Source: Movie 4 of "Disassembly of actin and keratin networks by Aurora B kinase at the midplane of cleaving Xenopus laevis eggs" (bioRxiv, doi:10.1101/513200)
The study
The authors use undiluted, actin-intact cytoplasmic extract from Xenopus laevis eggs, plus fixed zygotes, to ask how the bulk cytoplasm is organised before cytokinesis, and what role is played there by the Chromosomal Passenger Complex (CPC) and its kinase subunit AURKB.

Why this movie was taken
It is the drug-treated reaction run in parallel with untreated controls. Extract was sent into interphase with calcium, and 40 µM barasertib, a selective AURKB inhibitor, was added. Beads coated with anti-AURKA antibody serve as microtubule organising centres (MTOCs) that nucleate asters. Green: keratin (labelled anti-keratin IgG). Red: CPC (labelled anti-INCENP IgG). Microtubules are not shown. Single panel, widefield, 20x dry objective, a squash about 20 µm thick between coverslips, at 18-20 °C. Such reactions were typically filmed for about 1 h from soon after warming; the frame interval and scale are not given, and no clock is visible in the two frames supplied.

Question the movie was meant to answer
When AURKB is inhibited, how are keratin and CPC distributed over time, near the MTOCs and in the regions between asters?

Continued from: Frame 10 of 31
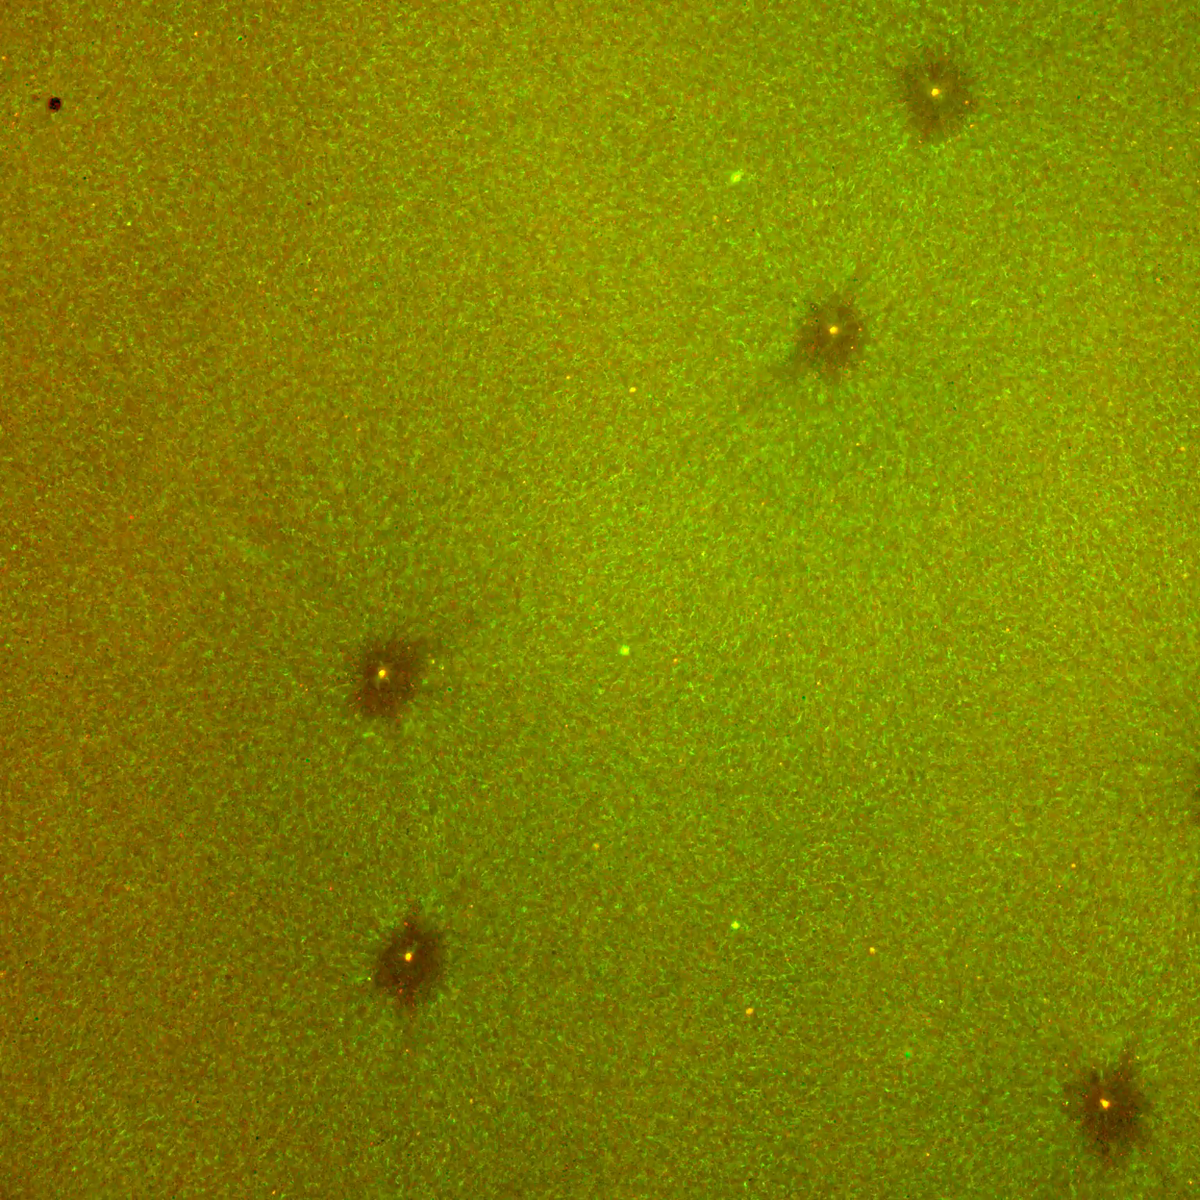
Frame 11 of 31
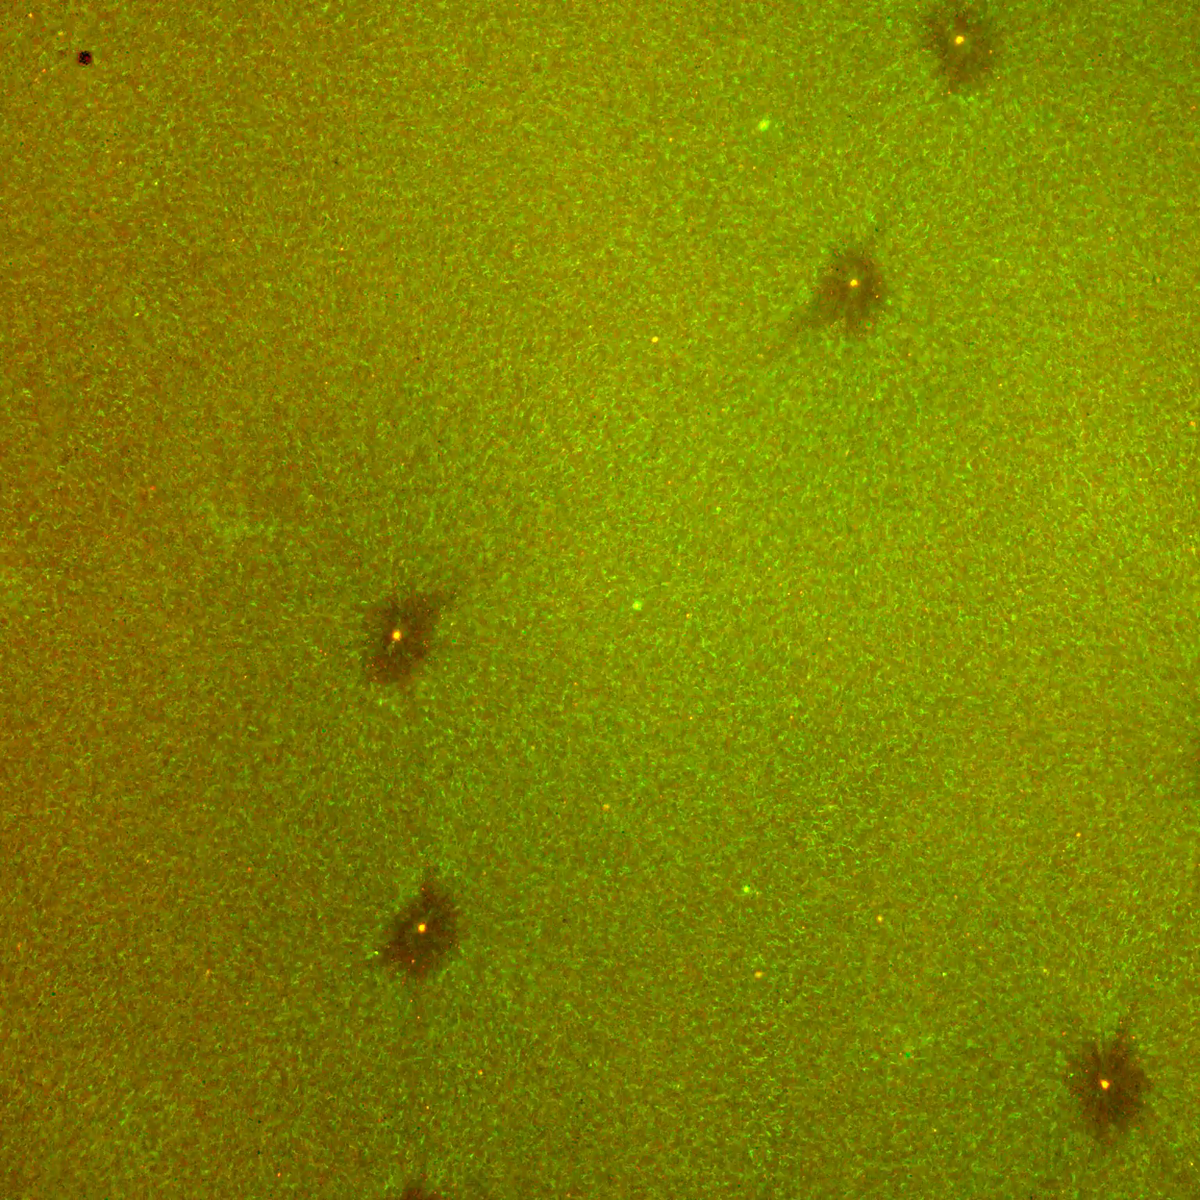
The asters are changing shape while the keratin network around them holds, with exclusion becoming more directional. The lower aster of the upper pair and the upper aster of the left-hand pair have each drawn their keratin-poor clearing into a more distinct taper, and the two tapers point roughly toward each other across the wide gap between pairs. Microtubule bundles probably extend along them, although stretching flow could have the same effect; simple drag is less likely, because one taper leads the drift and the other trails it. Keratin remains continuous across the middle of that gap.

Keratin threads also still fill the midzones within both pairs, with no CPC line, so keratin persistence without boundary CPC holds for another interval.

Both pairs separate by a few per cent, but aggregates near the left-hand pair spread almost as much. Flow therefore explains most of that pair's separation here, weakening the case for active pulling; the upper pair still modestly outpaces its neighbours.

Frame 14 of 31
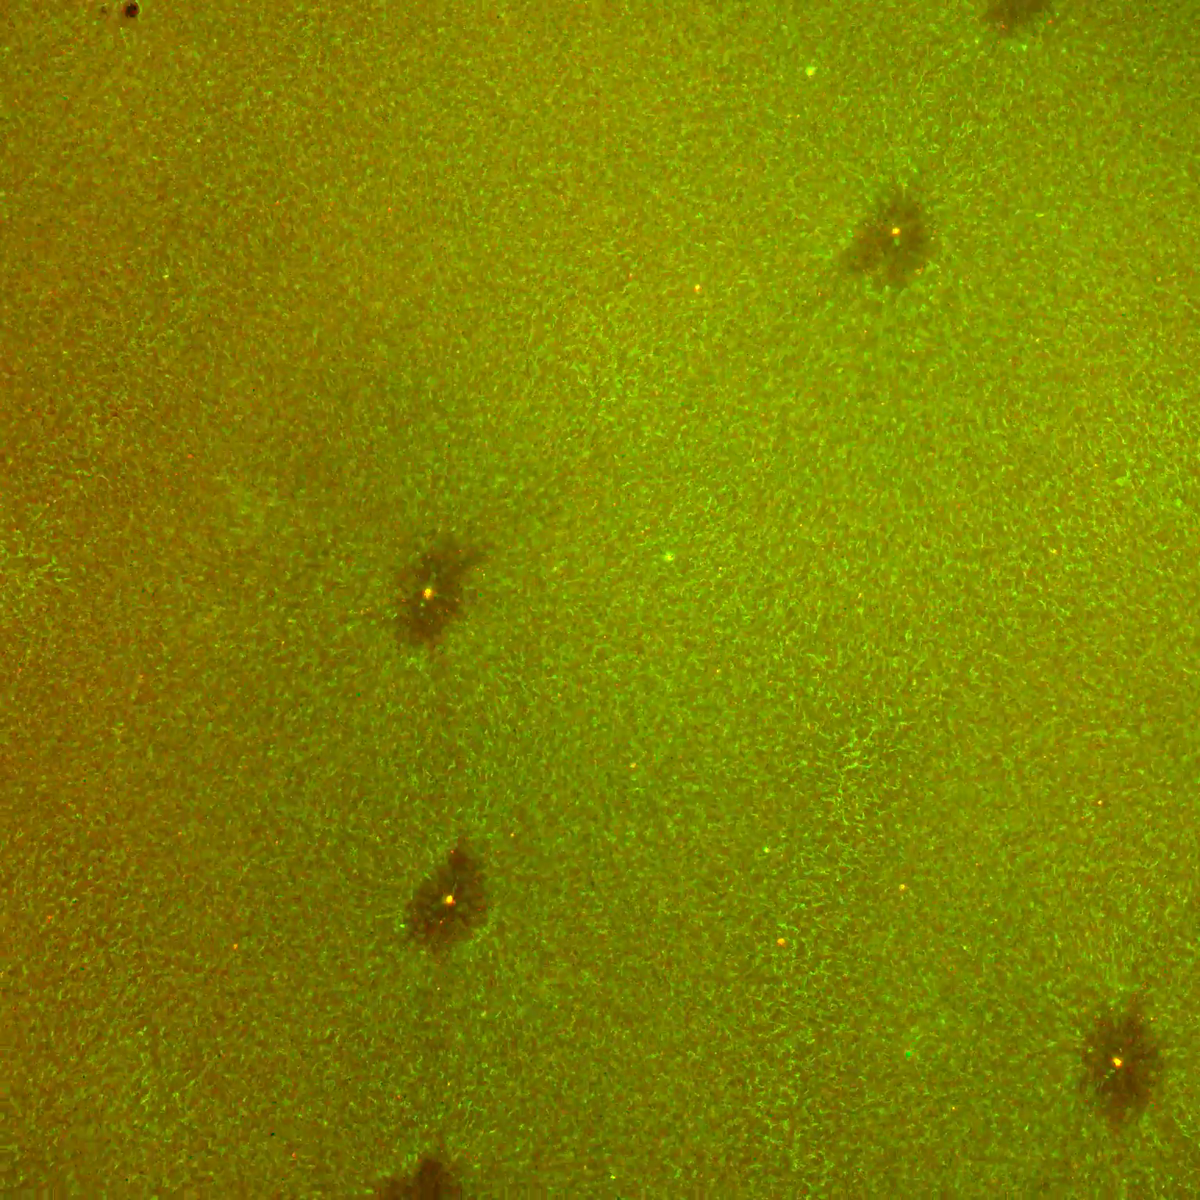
Keratin is now bundling most strongly in the zones between asters, where active AURKB would be expected to disassemble it. A small patch of thicker threads between the left-hand pair and the lower-right aster has grown steadily into a branched, broken band. It lies almost exactly midway between the facing asters and runs across the line joining them, like a boundary, with thread contrast some 40% above the average along that line. A weaker patch lies in the wide gap between pairs, and another coarse zone on the left-hand pair's outer side. CPC stays level across the band, as expected if barasertib blocks both recruitment and keratin disassembly. Keratin probably bundles there because microtubules are sparser, or is carried outward from the asters. A slight focus change softened the whole field, but would not place a band midway.

The clearings keep their size but become shallower, so keratin is starting to re-enter them. The upper pair's lower aster has shortened its taper into a blunt lobe while the left-hand one remains, so my "more directional" reading does not hold generally.

The left-hand pair separates by another 5%, while the surrounding cytoplasm stretches by about 3%. Flow now explains much of the movement, though not clearly all.

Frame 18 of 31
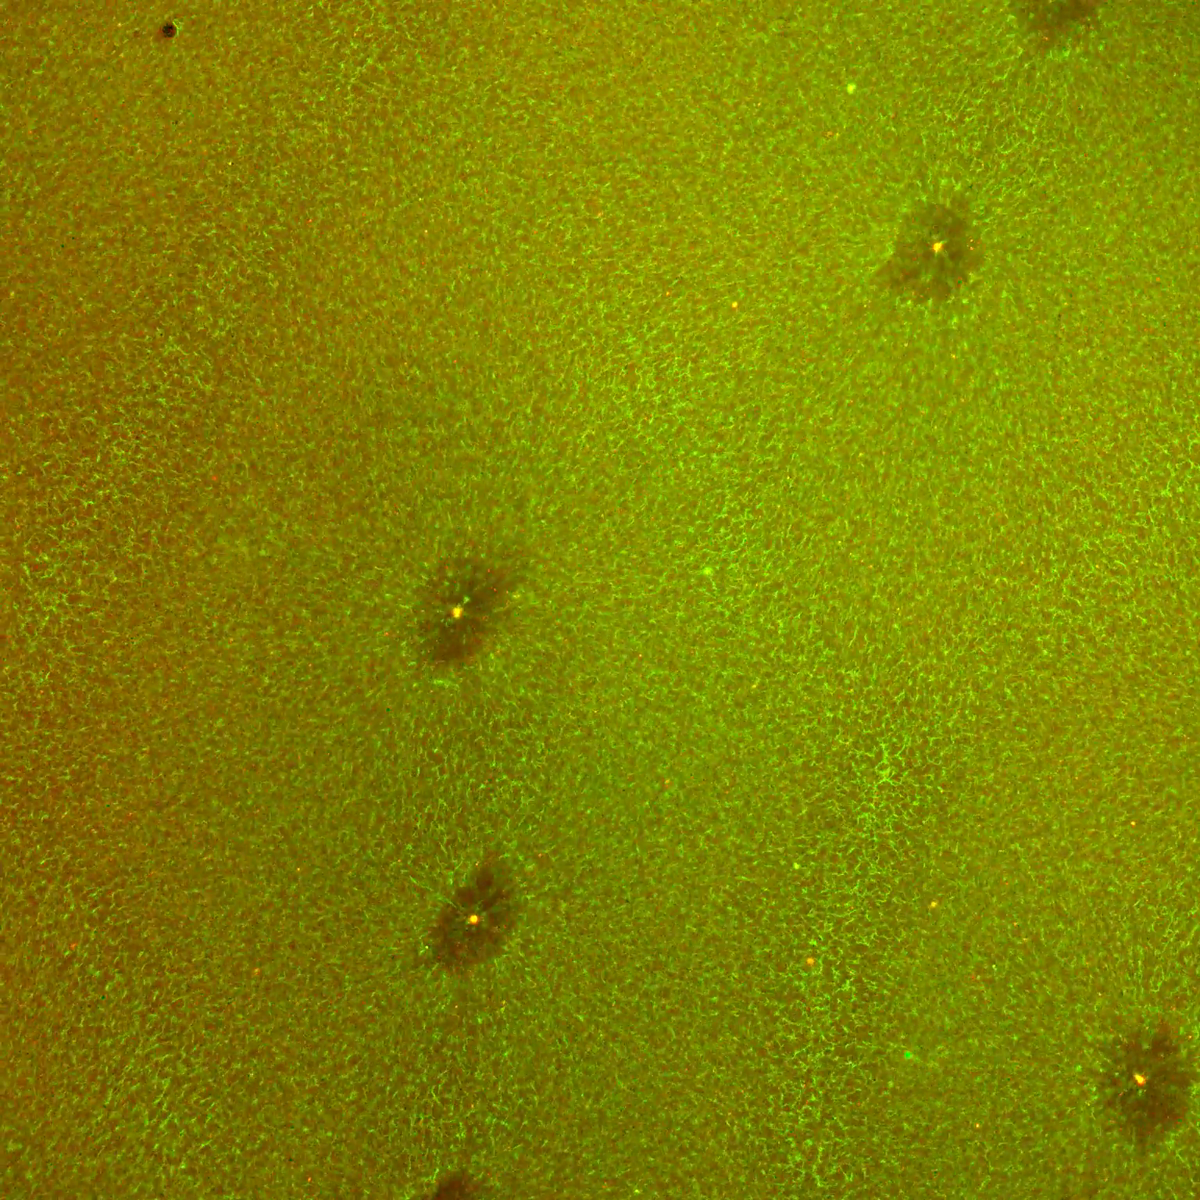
Keratin is bundling into a network that outlines the zones between asters. The band between the left-hand pair and the lower-right aster has brightened and branched. In the wide gap between pairs, scattered patches have grown toward one another into a loose diagonal belt lying crosswise between the facing asters, and a fainter arm appears between the upper pair and the lower-right aster. The three meet at a junction and follow the lines equidistant from neighbouring asters, where thread contrast is about a quarter higher than nearer the asters. Coarser threads also thicken within both pairs and on the left-hand pair's outer flank. The patches persist while carried by the flow, so uneven focus alone is now an unlikely explanation.

These are the places where boundary CPC would be expected to recruit AURKB and remove keratin, yet no CPC line appears, consistent with keratin filaments being left free to assemble and bundle. Transport away from asters could contribute, but these frames cannot separate it from local assembly.

The clearings persist with little further growth and keep filling in, and bright keratin clumps begin to gather at the beads, perhaps carried inward by dynein. The left-hand pair has almost stopped separating (under 1%) although drift continues, so whatever was stretching or pulling it has weakened, or the denser keratin network now resists it.

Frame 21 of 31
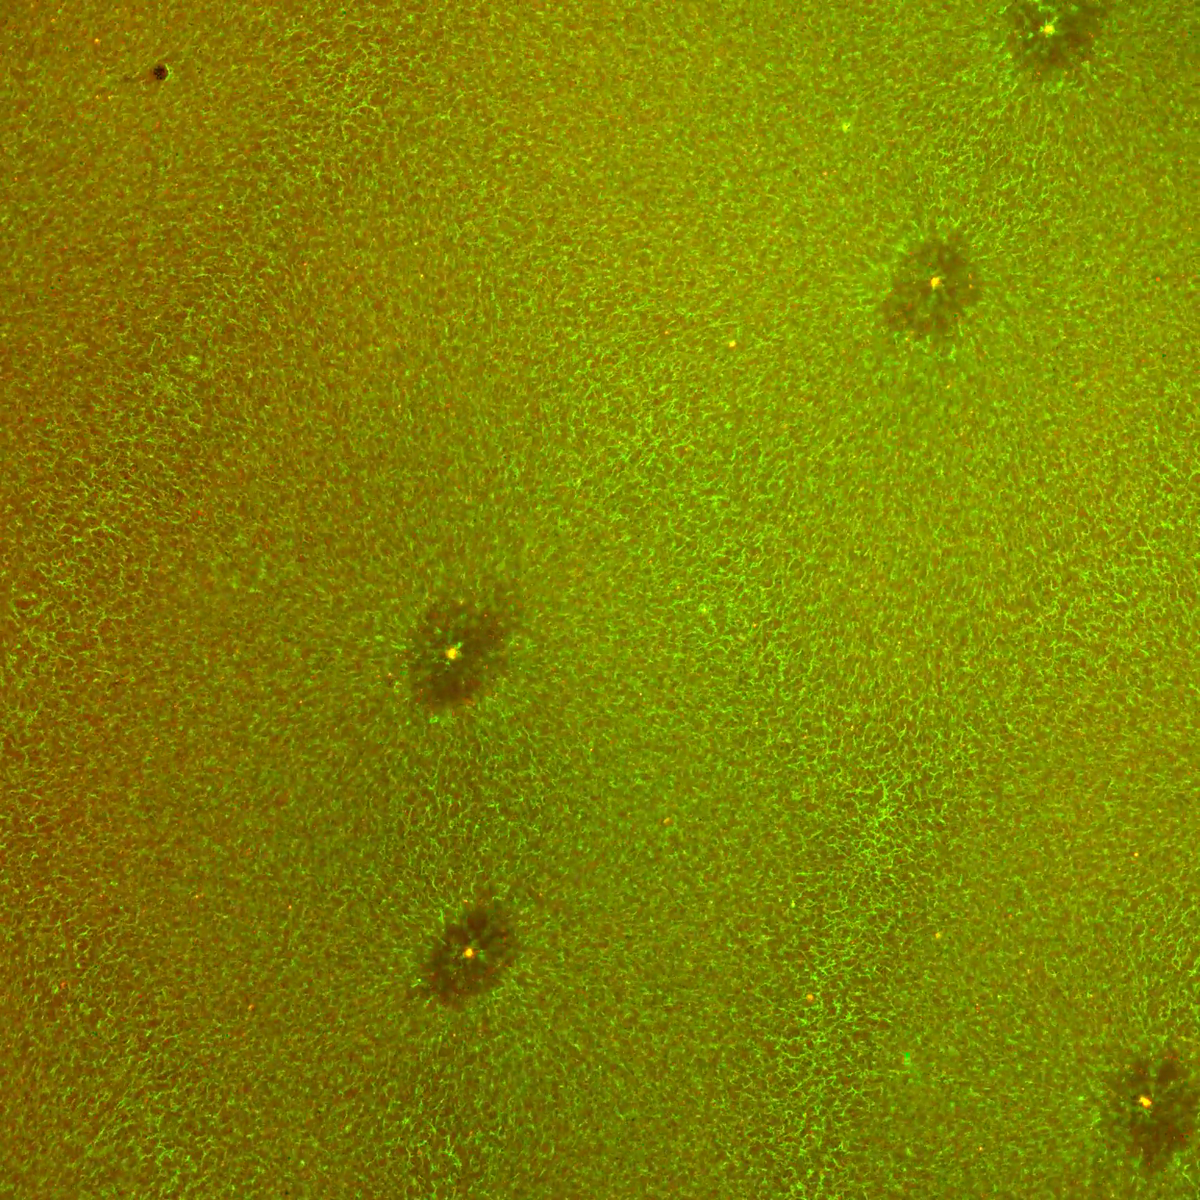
Keratin is joining its patches into a continuous mesh between the asters. In the wide gap between pairs, the loose belt fills in steadily, with threads bridging its former gaps until it nearly meets the band beside the lower-right aster. That band broadens more than it brightens, so the network is now mainly spreading rather than thickening. Around the upper pair's lower aster, threads just outside the clearing point outward more clearly, probably aligned by its microtubules.

CPC still forms no line across any of these zones. This long persistence makes a mere delay in boundary recruitment less likely and fits keratin being spared AURKB-driven disassembly, although untreated controls are needed to show that.

The clearings hold their size. The left-hand pair now draws together by nearly 3%, a small but steady reversal that exceeds the compression between more distant aggregates. Outward pulling is therefore not dominating here; uneven local flow, or actomyosin contraction through the keratin-rich cytoplasm, could explain it.

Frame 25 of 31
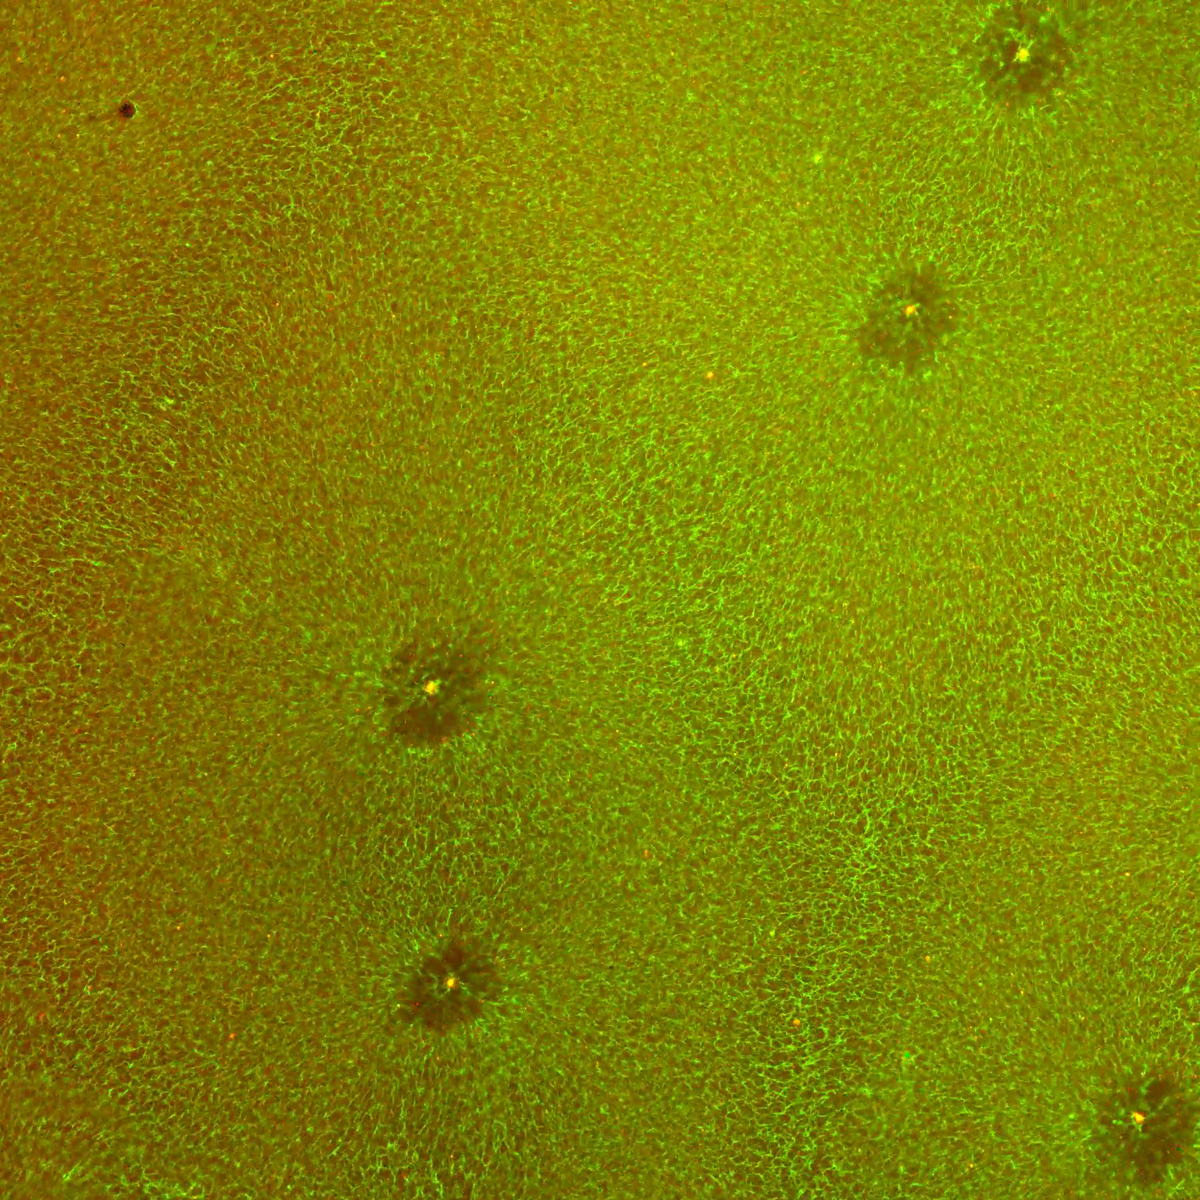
Keratin is closing its patches into one connected mesh. The belt in the wide gap between pairs now joins the band beside the lower-right aster, and that band stands out less because its surroundings have become equally threaded. Longer, more interlinked threads suggest continuing filament growth and bundling, though no frame catches individual joining events. In the belt, many threads now share a slanting direction, which flow could impose. Threads at the clearing edges keep their outward alignment, probably guided by aster microtubules, and the clearings become slightly shallower as keratin clumps persist at the beads.

CPC draws no boundary line. Its only strong points are at the beads themselves, inside a shallow CPC dip, so they may report antibody held by the beads rather than CPC on the asters. A faint copy of the keratin mesh in the CPC signal is probably crosstalk. Keratin therefore persists where AURKB would be expected to remove it.

The left-hand pair's upper aster has lost most of its taper, and its partner's clearing is rounder, suggesting that the directed microtubule bundles have weakened. The left-hand pair closes by about 1%, no more than the cytoplasm around it, so bulk flow is sufficient here, weakening the earlier case for local contraction.

